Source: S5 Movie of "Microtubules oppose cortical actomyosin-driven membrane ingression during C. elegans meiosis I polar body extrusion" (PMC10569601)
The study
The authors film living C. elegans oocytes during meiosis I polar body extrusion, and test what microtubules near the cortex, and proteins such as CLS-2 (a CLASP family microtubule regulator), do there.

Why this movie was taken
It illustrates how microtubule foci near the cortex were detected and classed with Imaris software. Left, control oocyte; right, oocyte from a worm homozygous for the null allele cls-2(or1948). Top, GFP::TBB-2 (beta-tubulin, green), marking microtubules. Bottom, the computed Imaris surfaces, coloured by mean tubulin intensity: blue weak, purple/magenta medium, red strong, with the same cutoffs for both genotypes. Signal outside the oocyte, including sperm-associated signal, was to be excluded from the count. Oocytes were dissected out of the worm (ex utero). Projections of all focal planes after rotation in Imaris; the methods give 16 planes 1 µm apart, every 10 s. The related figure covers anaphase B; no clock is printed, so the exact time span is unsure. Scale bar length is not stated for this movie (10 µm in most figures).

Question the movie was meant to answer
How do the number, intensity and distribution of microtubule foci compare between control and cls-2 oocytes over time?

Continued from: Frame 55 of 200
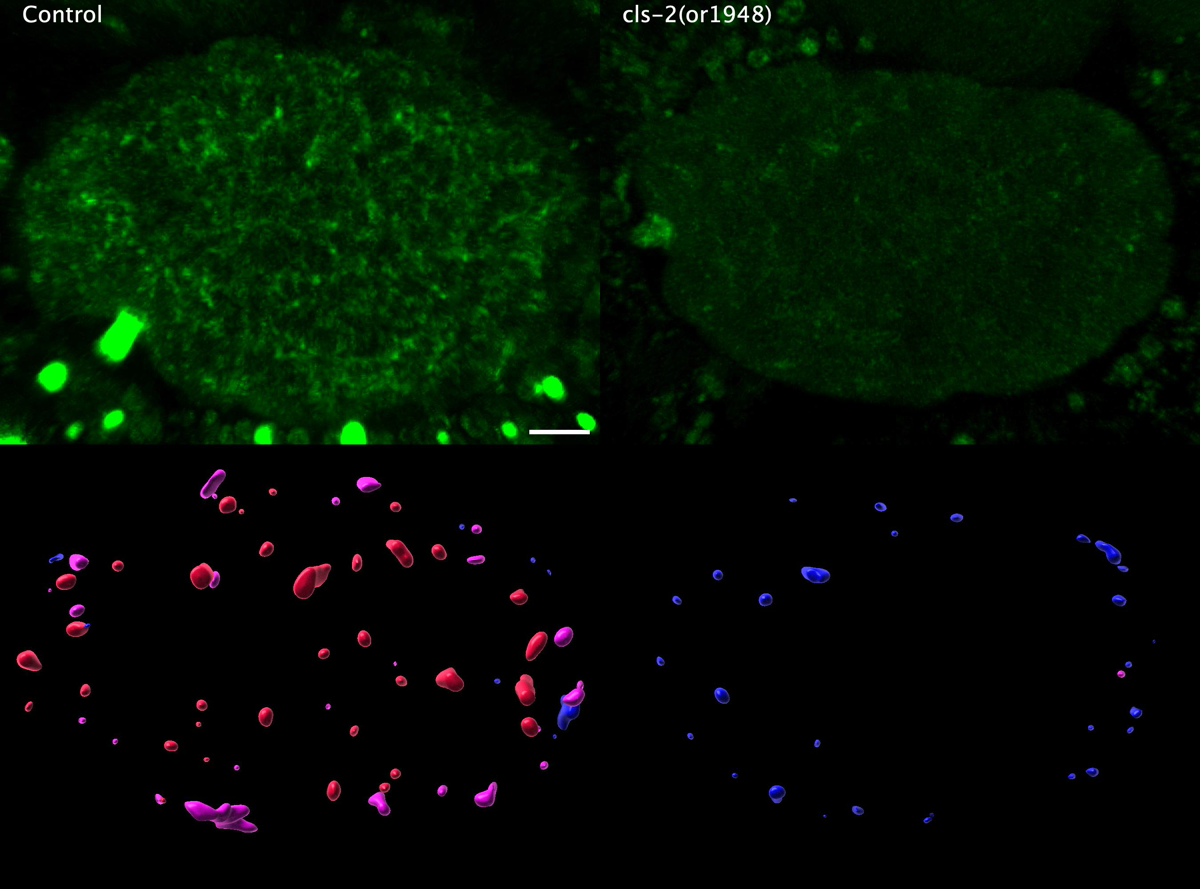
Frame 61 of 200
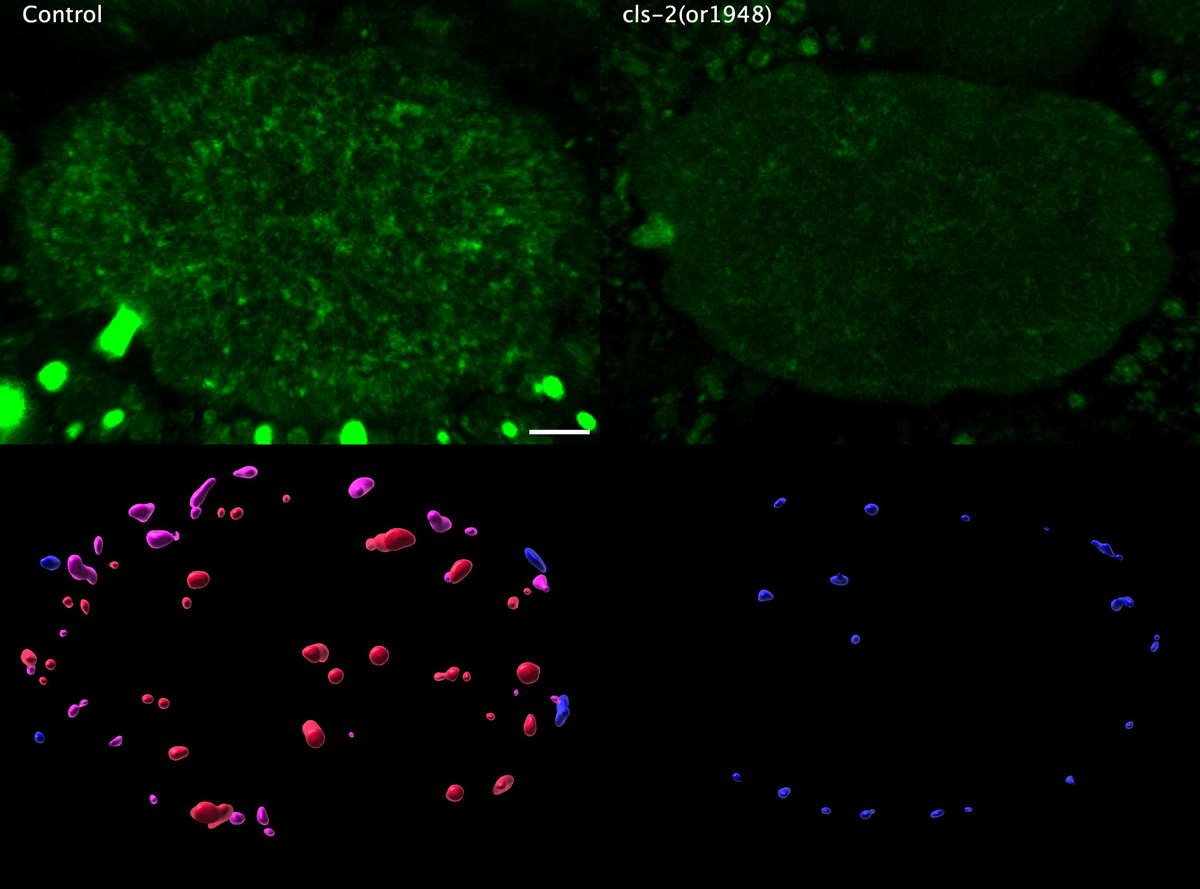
The control oocyte keeps exchanging polymer among its cortical foci, and even sites that seemed durable prove temporary. The large strong off-centre focus has gone, while new strong foci appear near the middle. Several medium foci now line the edge toward one end, so polymer has redistributed without an obvious loss of the network. The cluster near the sperm-lined side stays in place but becomes smaller and returns from medium to strong, which fits local compaction or regrowth, although a depth change could also raise its class. The weak, elongated focus at the far edge still persists. The spindle is now about a quarter longer than at the start and clearly narrower, and its outer part projects beyond the sharpened notch. This fits anaphase elongation as cortex draws in around the spindle to form a polar body.

The oocyte without CLS-2 drops to just under twenty foci, all weak and mostly peripheral, so the earlier rise was transient. Its small medium focus has gone, but an elongated focus and a neighbour at one end remain near their earlier sites. Faint filaments near the middle yield few detected foci, again suggesting that polymer forms without accumulating much. The dent in its outline has deepened.

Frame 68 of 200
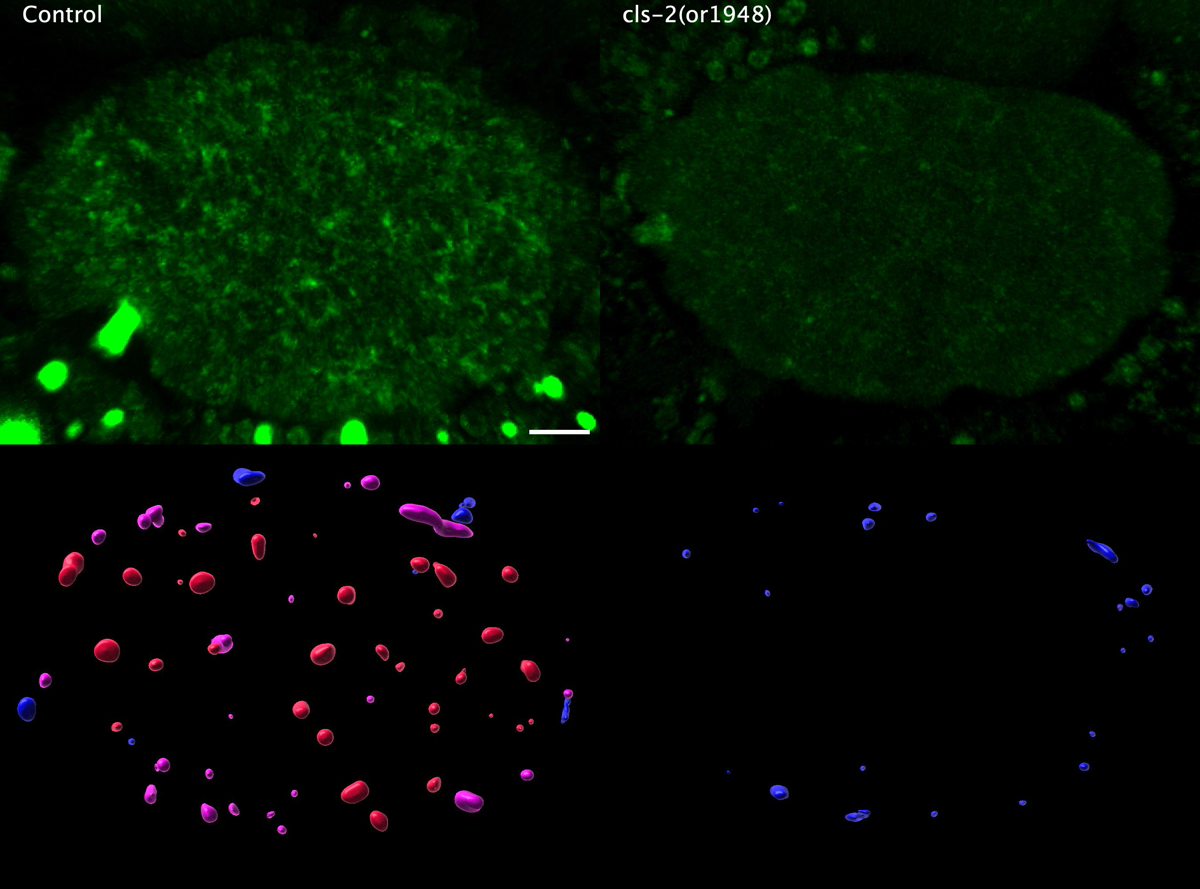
The control oocyte spreads its tubulin-rich foci more evenly, with strong foci now occupying much of its interior, including the region between the middle and one end that was nearly empty of them. Total foci rise only slightly, so polymer is probably being rebuilt at new sites while other clusters disassemble, although changes in depth could contribute. A large strong focus near one side has gone, and a long medium bundle now lies nearby along the edge. The cluster beside the sperm-lined side shrinks and drops back to medium. Several strong foci near the middle and edge, and the weak elongated focus at the far edge, stay close to their earlier places, so turnover remains uneven.

The oocyte without CLS-2 loses about half of its spindle's tubulin signal above the surrounding cytoplasm in this one step, so microtubules are failing at the spindle as well as beneath the surface. Published cls-2 spindles likewise lose microtubules during anaphase (PMC7571700), though movement in depth could contribute. A second dent joins the first in its outline. It still has about twenty foci, all weak and mostly peripheral; the elongated one at one end and two along one side persist, while those near the middle vanish as the faint filaments there fade.

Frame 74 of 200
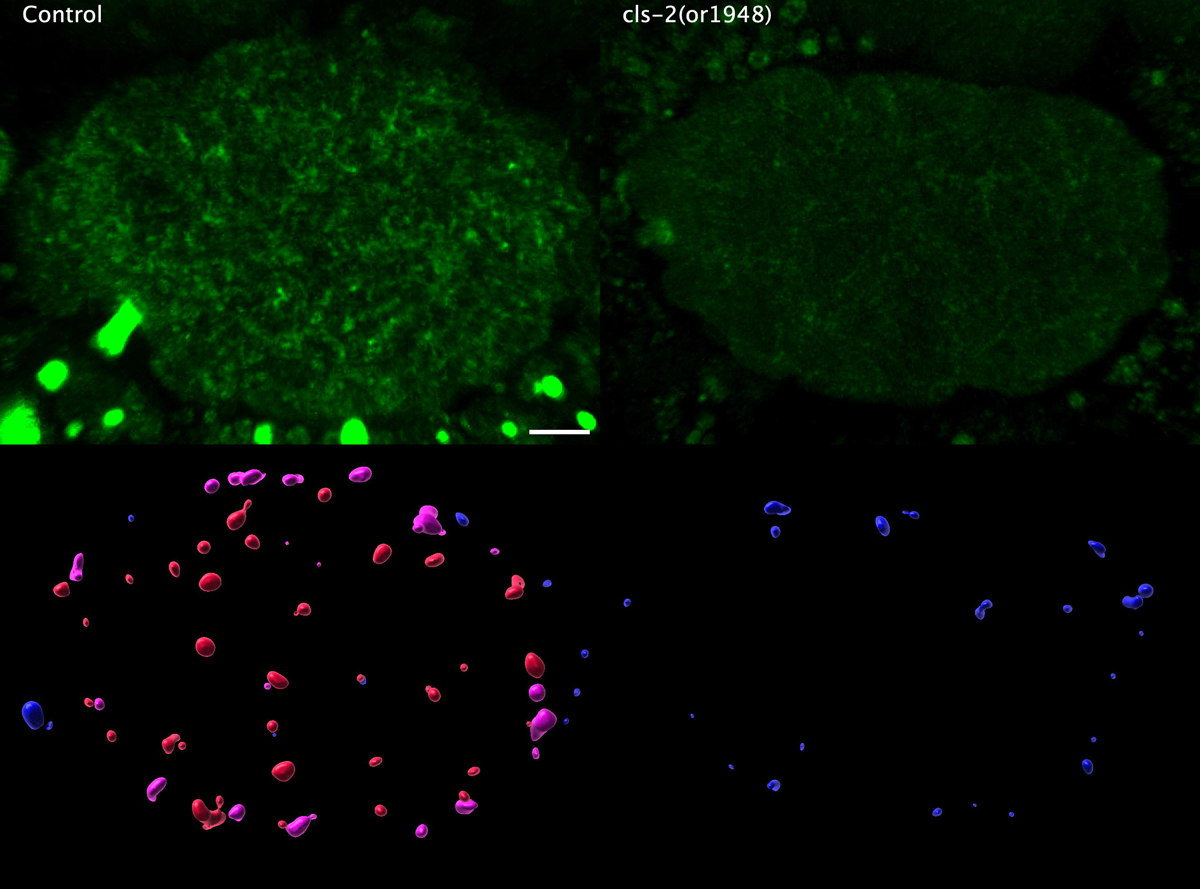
The control oocyte keeps its total number of foci near the earlier level but shifts several toward its periphery. Medium foci now line one long side and cluster along one end, while the interior holds fewer strong foci. The long edge bundle has given way to a compact medium cluster nearby, which could reflect shortening, compaction or a change in depth. The weak elongated focus at the far edge, among the most persistent sites so far, has gone, leaving tiny weak foci beside new medium ones. A large weak focus at the opposite end and a few strong foci remain nearly in place, so turnover is still uneven. The spindle continues to elongate and narrow.

The oocyte without CLS-2 scallops its outline, with several indentations now along one long side and one end. Loss of CLS-2 is known to increase furrowing across the oocyte surface (PMC7571700), so this fits a contracting, less stiff cortex. Its spindle dims further. More thin filaments appear, including a long one off-centre, and a weak focus appears close to it, but all of its twenty or so foci remain weak. Microtubules can therefore reach visible length without CLS-2, so low polymer density or poor bundling probably contributes to the defect. Several foci at one end persist, while the elongated one there shrinks.

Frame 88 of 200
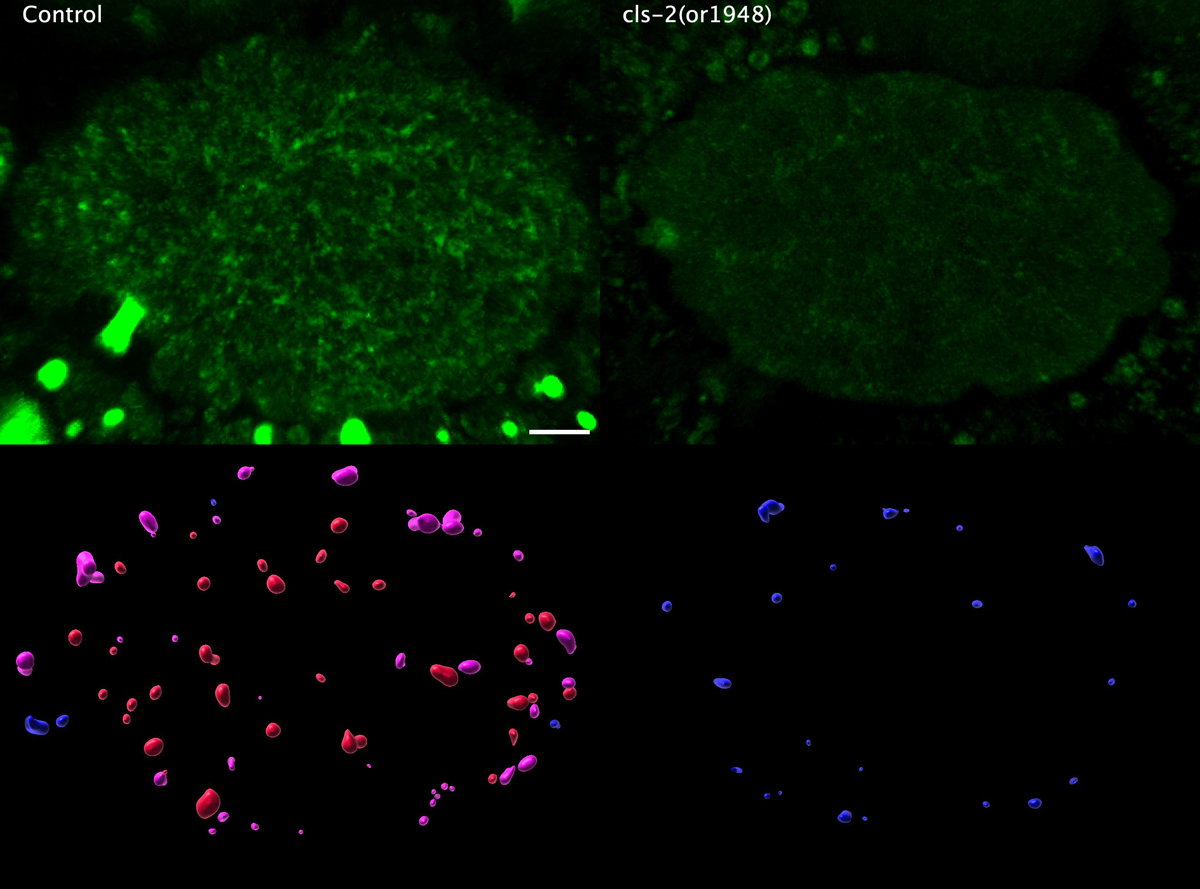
The control oocyte clears and rebuilds strong tubulin foci within its interior while its cortical network persists. Much of the middle empties as foci gather toward the sperm-lined end and outer edge, then strong foci reappear there, mostly at new sites. This fits local disassembly and regrowth better than lasting movement of polymer to the periphery, so the earlier shift outward was transient; depth changes could still contribute. Medium foci along one long side and a weak site at the end outlast this turnover, though the weak site shrinks and now pairs with a neighbour. Oblique streaks in the network suggest brief bundling or alignment. The spindle, now about 40% longer than at the start, barely lengthens further, and the oocyte's edge stays drawn in beside it.

The oocyte without CLS-2 loses its long filament from view, and its foci, about twenty, stay weak and mostly peripheral. The group at one end disperses, while two edge foci persist, one becoming curved, still without gaining intensity class. Its outline stays scalloped and its spindle dim, so furrowing continues around a spindle that has lost most of its earlier tubulin signal.

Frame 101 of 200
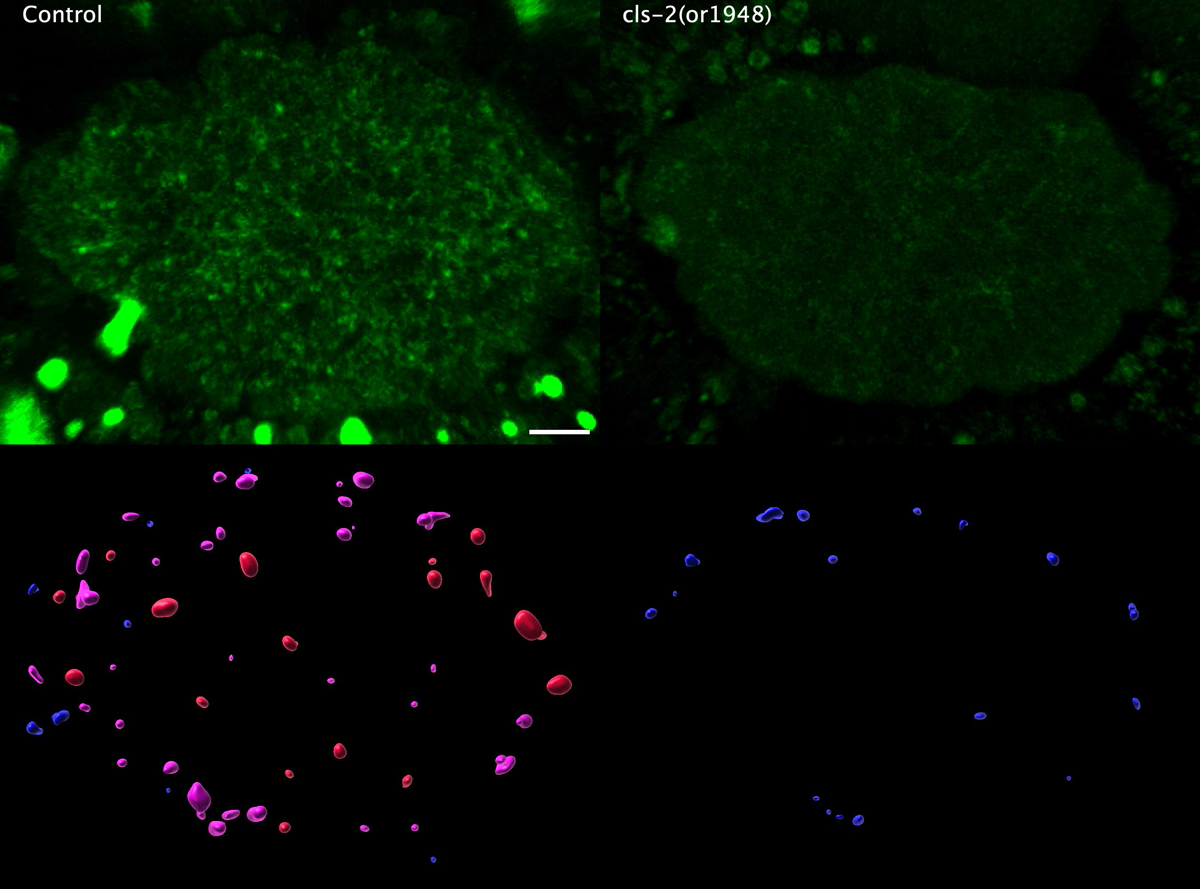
The control oocyte now holds less of its microtubule polymer in strong foci, although its network persists. Strong foci stay numerous at first, mostly at new sites, then fall to about half. Medium foci now predominate and the total drops modestly. Partial disassembly or loosening of clusters fits this, but a change in depth could push foci below the shared cutoffs, and similar earlier swings reversed; overall tubulin signal is no lower than at the start, so bleaching alone is unlikely. Some remaining strong foci are large, including two near one end, so loss is uneven. A short, bright bundle forms near the spindle notch. The weak pair at that end briefly reads as one larger focus and then as two again, as if polymer filled and left the gap. A medium cluster nearby persists throughout.

The oocyte without CLS-2 keeps just under twenty foci, all weak, with its interior almost empty of them. A few edge sites recur, so its lasting contrast with the control is in both number and intensity. Its outline is strongly scalloped along one long side and the end away from the spindle, while the control's is only mildly uneven. This fits the greater surface furrowing reported without CLS-2 (PMC7571700).

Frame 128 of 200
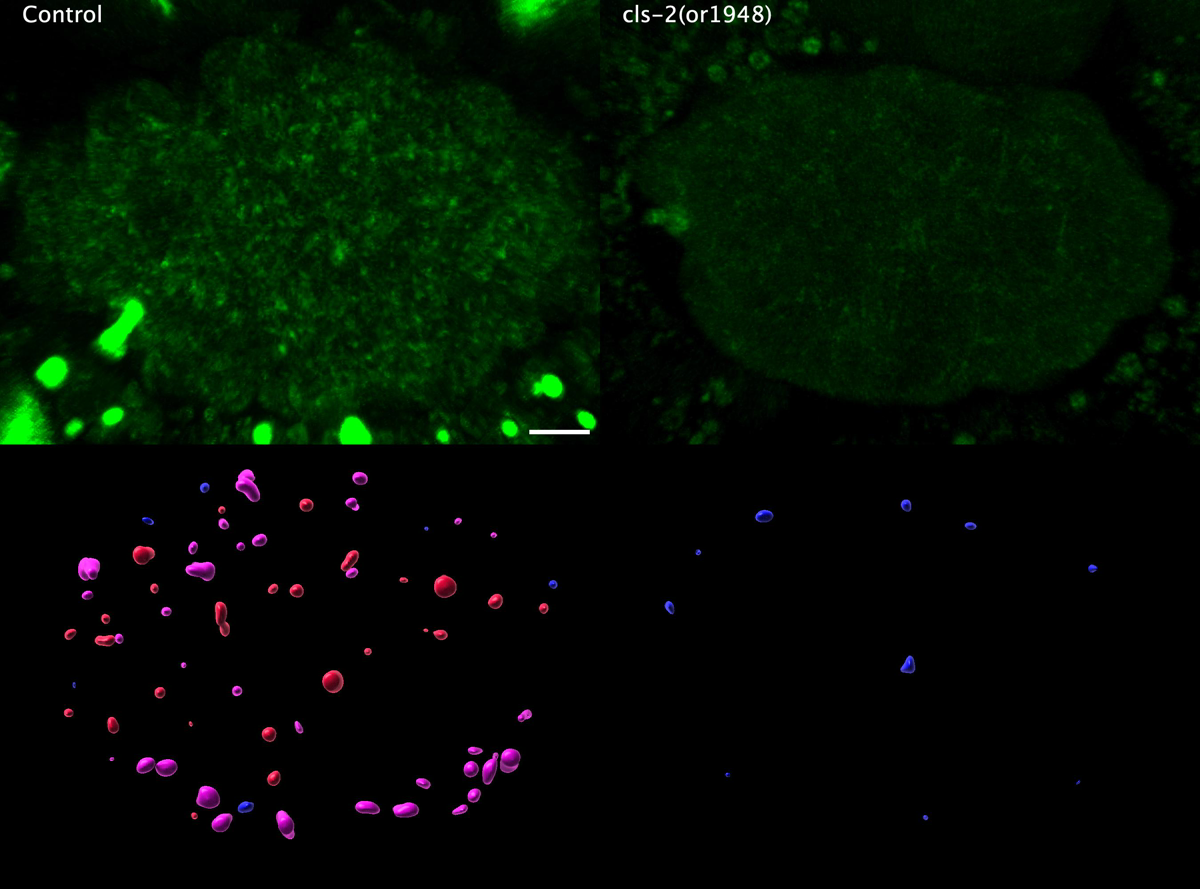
The control oocyte begins to lobe its surface as its spindle thins. A furrow enters the long edge opposite the spindle early in the interval and separates a rounded lobe near that end. The spindle lengthens again, to about one and a half times its starting length, and develops a waist. Together these fit anaphase B, when the contractile cortex furrows and the polar body ring closes around the spindle; no marker reports myosin or chromosomes here.

Strong tubulin foci rebound by about two thirds and then fluctuate, so their earlier decline was another reversible swing. Medium foci mostly occupy the periphery, perhaps because the curving cortex lies deeper and looks dimmer. Along the edge away from the spindle notch they collect, briefly form an elongated bundle, then resolve into a tight group of smaller foci, which fits local bundling followed by loosening or splitting. The short bundle near the notch disperses.

The oocyte without CLS-2 keeps its scalloped outline, and a small knob starts to project outward from its dim spindle. It still forms thin filaments, yet its foci fall gradually from just under twenty to about ten, all weak. Bleaching could contribute, since its overall signal has drifted down by about a sixth since the start, although the control's count shows no matching decline. One larger weak focus appears near the middle, so local clustering remains possible without reaching higher intensity.

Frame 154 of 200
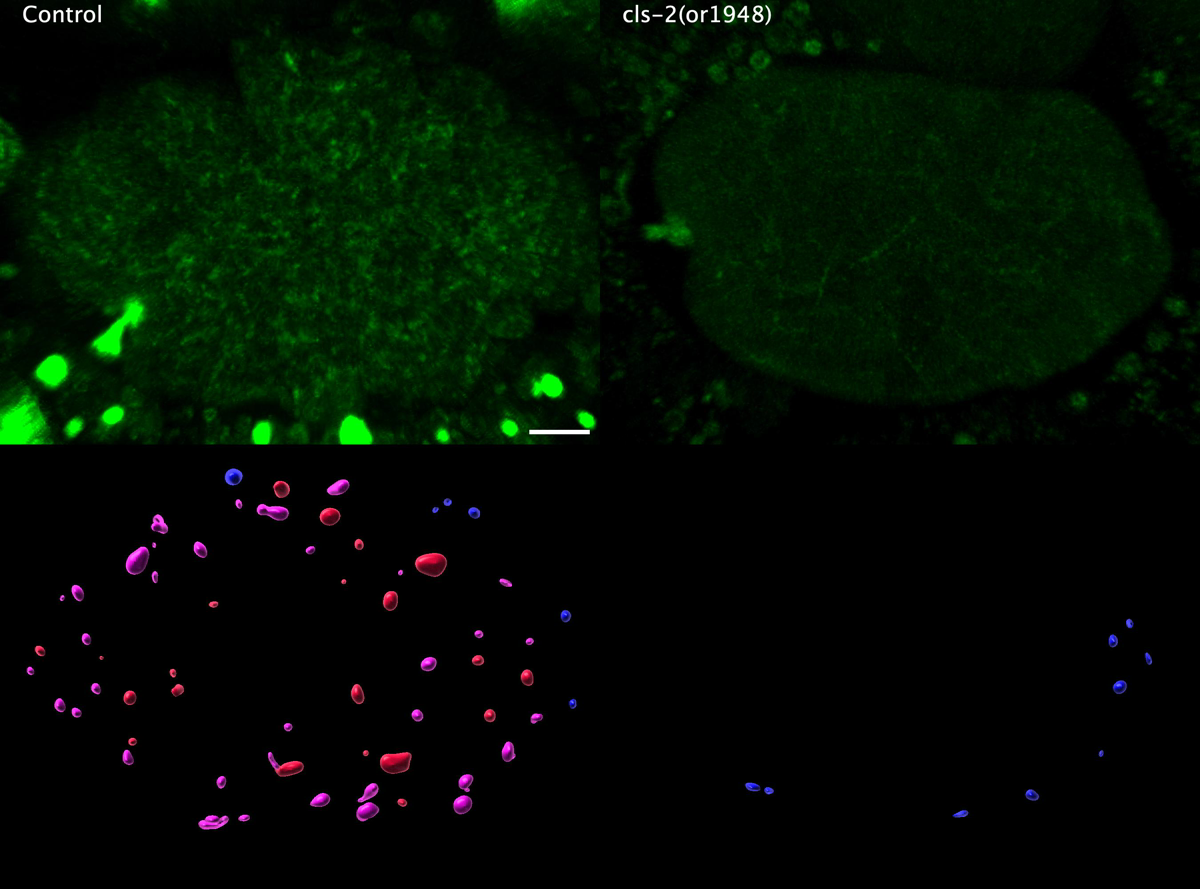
The control oocyte is now folding its surface deeply. The furrow on the long edge opposite the spindle gives way to a deeper cleft that leaves the cell lobed, clearest late in the interval. In C. elegans, the actomyosin cortex ingresses at several sites during polar body extrusion (PMC7571700), so this fits contraction; pressure after dissection remains possible. The spindle stretches further and its waist narrows to give a dumbbell, its outer half beyond the cell's edge, which dates the scene to late anaphase B.

Its microtubule network persists. Apart from a brief dip, foci stay near sixty and mostly medium or strong, but the middle thins as larger clusters form toward the edges. A branched medium cluster appears near one end and soon breaks into smaller foci, consistent with brief bundling or merging.

The oocyte without CLS-2 does the opposite at its surface: its scalloped outline smooths by the end, so its furrowing ends while the control's is at its deepest. Its spindle brightens again, with the knob still projecting outward from it. Its foci fluctuate around ten, all weak, so their earlier decline has slowed. They end mostly toward the end away from the spindle and along one long side, while the filaments now crossing the middle yield no foci, again separating polymer formation from accumulation.

